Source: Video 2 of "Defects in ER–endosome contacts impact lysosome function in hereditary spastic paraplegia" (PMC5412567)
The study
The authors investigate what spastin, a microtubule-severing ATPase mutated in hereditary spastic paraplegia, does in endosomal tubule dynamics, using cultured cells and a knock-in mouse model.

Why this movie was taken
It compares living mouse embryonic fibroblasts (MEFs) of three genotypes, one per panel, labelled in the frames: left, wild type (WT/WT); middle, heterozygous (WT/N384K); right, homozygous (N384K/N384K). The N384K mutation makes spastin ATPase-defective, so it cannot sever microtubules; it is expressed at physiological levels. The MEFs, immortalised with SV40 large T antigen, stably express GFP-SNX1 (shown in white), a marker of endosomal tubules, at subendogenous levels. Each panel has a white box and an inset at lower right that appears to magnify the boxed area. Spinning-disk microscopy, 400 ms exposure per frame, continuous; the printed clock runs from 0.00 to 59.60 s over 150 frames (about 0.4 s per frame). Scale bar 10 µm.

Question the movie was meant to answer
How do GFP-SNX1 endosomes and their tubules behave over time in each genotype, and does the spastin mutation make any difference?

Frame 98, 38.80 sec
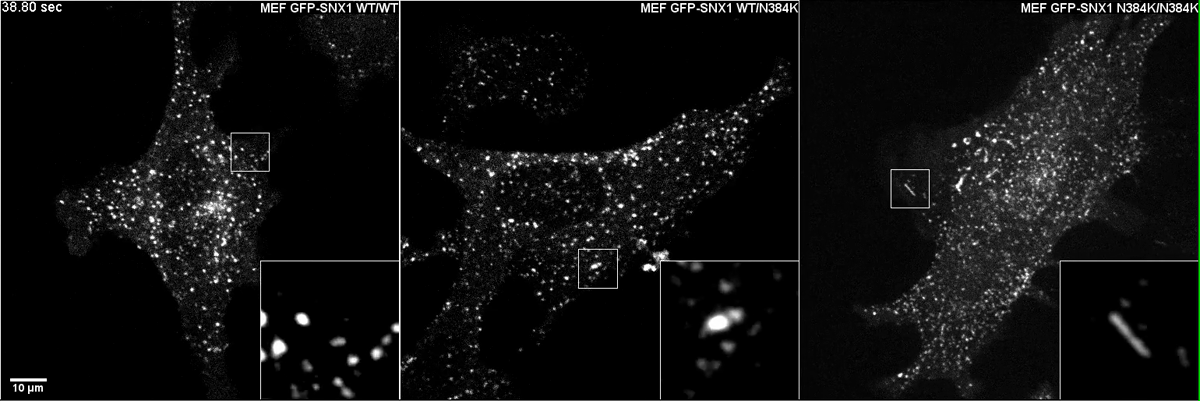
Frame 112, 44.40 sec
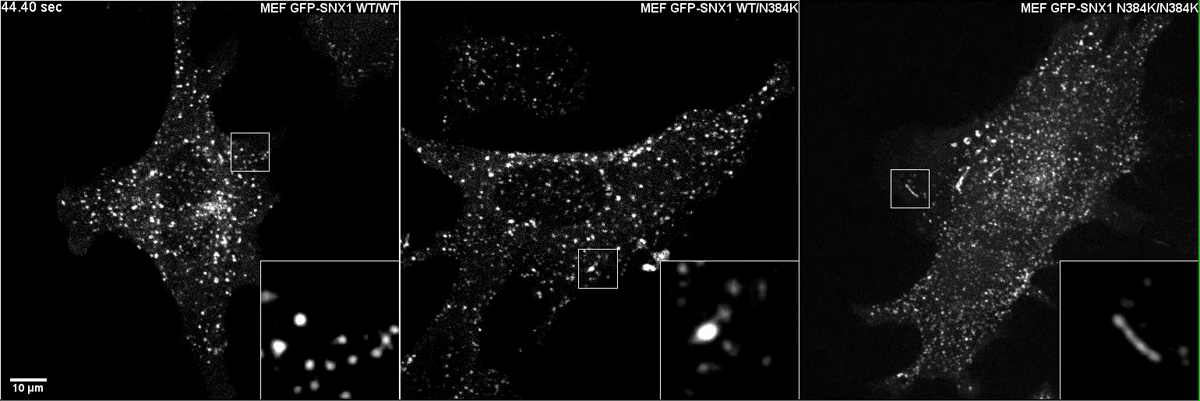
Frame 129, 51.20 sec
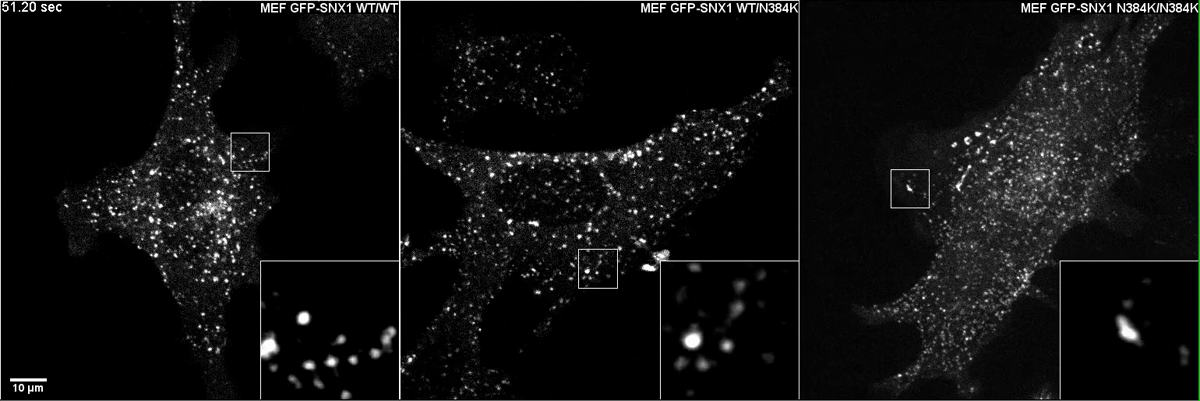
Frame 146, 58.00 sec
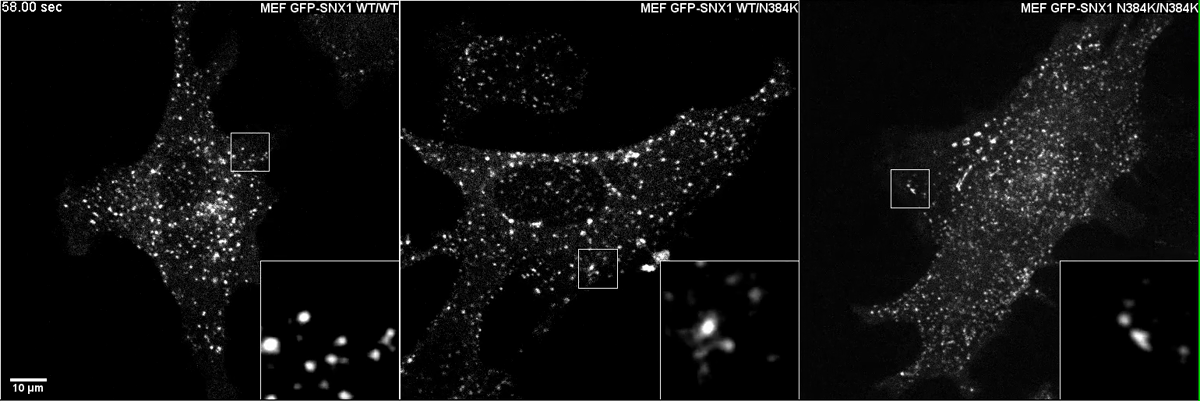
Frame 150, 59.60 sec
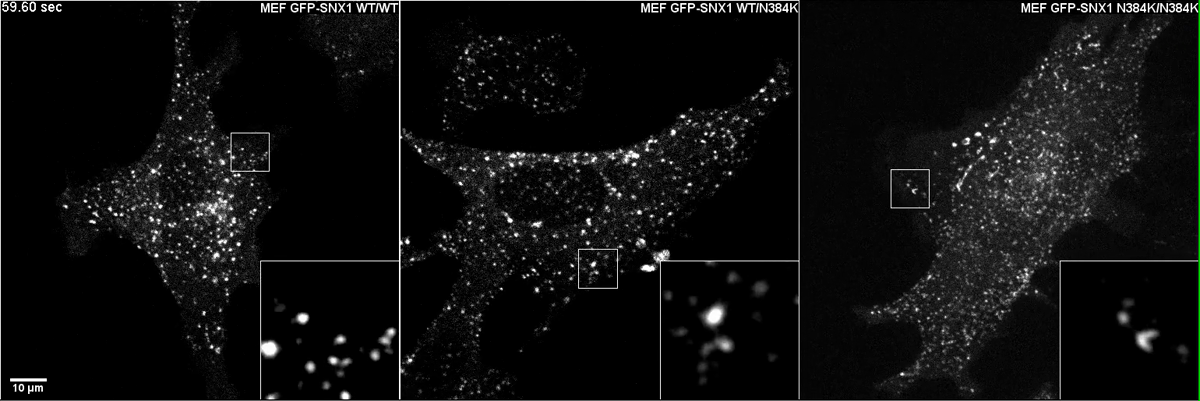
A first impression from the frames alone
Apparent scission follows tubule collapse and sheds the outer end, not the stretched inner tip. Seen: the endosome stays unbroken while it reaches its greatest length of about 5 µm (to about 48.8 s). Its inner end draws back within about 2 s. Only then, in a shorter rod, does a dip appear and deepen until a small outer piece separates (57.6-59.6 s). Known: pulling by motors is thought to help thin and cut endosomal tubules. Inference: if this is scission, peak elongation was not enough to cause it. Loss of tension, SNX1 re-clustering or late recruitment of a cutting factor may permit it. The outer piece could be a vacuolar remnant left behind as the larger inner part becomes the carrier. The notes describe retraction and division but do not ask why division comes after collapse and at the opposite end. This is one event, and the recording stops soon after.

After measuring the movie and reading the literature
Stretched endosome splits only after snapping back
In one endosome of one spastin-mutant mouse cell, a 5 µm stretched structure did not break at full length but snapped back to about half and, 6-8 seconds later, came apart close to where its original body had been, as its inner part began moving away again.

This rests on one endosome in one cell. The tests that would make it more, a second membrane marker and many aligned N384K events, cannot be run here, and a search of the same movie found no second scoreable homozygote event.

What is seen: the boxed endosome starts as a bright bulb on the outer side with a tubule pointing into the cell. Over 48 s it stretches inward to 5.4 µm without breaking. In frames 124-130 its inner end shoots back at about 1 µm/s while the outer end stays put, leaving a rod of about 3 µm. At frames 142-146, 6-8 s after retraction began, it comes apart. The outer piece takes about 29% of the signal and the total changes by under 2%. No drift or repeated frames. The order stretch, collapse, division is real.

Three parts of the reading change. First, the dip is not new after collapse. In frames 95-124 a waist (ratio 0.71-0.81) lies 1.1-1.35 µm from the outer edge; the later cut is 1.0-1.2 µm from that edge. The dip is absent in frames 127-130, so its continuity is not proven. I had thought the waist fixed in the cell, but in those frames it moves with the outer edge, so I withdraw that. Second, the outer end is where the bulb sat for 38 s, so this is probably an ordinary base fission by the authors' 1.5 µm rule, with the larger inner part as the leaving tubule. The small size of the outer piece argues against this. Third, the pieces part while the inner portion moves inward again at about 0.19 µm/s, which does not favour release by loss of tension. Nor does it prove a pull: reconstituted CHMP1B-IST1 tubes need about 3 µm/s.

Does it repeat? In 1 of 3 other boxed knockdown events: the Video 1 tubule shortens from about 3.3 to 2 µm and sheds a faint tip piece about 6 s after collapse began. Those in Videos 3 and 4 break at near-full length. Collapse is not required.

The source paper presents this as a slow fission and treats fission and collapse as separate fates; the passages read do not describe them in sequence. What is left as new is that order, in one event. Cause, membrane cut, motors and the role of the mutation are untested. The next test is to rescore the authors' 3-minute recordings for fission time against retraction onset, in all genotypes.

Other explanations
1. SNX1 re-clustering with a thin unlabelled membrane still joining the pieces: 17%. For: single marker; movie ends 1.6 s after frame 146. Against: gap signal 7-13% of flanks, pieces move and change shape independently.
2. Two touching or transiently fused endosomes that came apart: 14%. For: waist at about 1.2 µm from the outer edge well before the split; nearby puncta. Against: grows from one bulb with a tubule; the neighbour at (909,181) stays separate.
3. The body travelled inward and the outer piece is a carrier shed outward: 6%. For: brightest and larger mass is inner after frame 128. Against: outer piece stays where the outer end was; the inner part moves.
4. Focus, bleaching, drift, splice or scaling artefact: under 3%.

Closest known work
Nearest: PMC5412567 (source, passages opened): same event class, slow base fission with spastin loss. New here: only the order partial collapse, then base split, in one event, where the paper's classes treat collapse and fission as alternatives.
PMC9303997 (passages opened): CHMP1B-IST1 coated nanotubes sever on extension; pulling slower than 3 µm/s does not sever. Compatible with slow growth (about 0.1 µm/s) not breaking the tubule, but renewed movement at 0.19 µm/s is also far below that threshold, which counts against pulling alone as the cause. In vitro.
PMC5576516 (passages opened): BAR-scaffold friction scission, pulling needed about 50 nm/s; growth here exceeded that without breaking, which counts against a simple form of it. Different protein.
PMC9274145 (passages opened): ER contact and actin at the neck set fission site; late endosome buds, coronin depletion.
PMC4071412 (passages opened): review; motors and abrupt motility changes linked to tension and fission.
PMC4021352 (abstract only): motors supply longitudinal tension for fission.
Searches 20-23, 27, 28, 31, 34, 35 gave no report of retraction followed by fission of an SNX1 tubule; the search covers titles and abstracts only.

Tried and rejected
Drift, repeated frames, bleaching, inset-only scaling and focus loss rejected. Single-frame max profiles gave noisy minima, so averaged width-integrated profiles were used. Waist fixed in the laboratory frame: tested and withdrawn. Search for further homozygote events: found none scoreable; the detector misses short, dim or crowded tubules. Heterozygote inset too crowded to score. Collapse before fission as a rule: not supported by Videos 3 and 4.

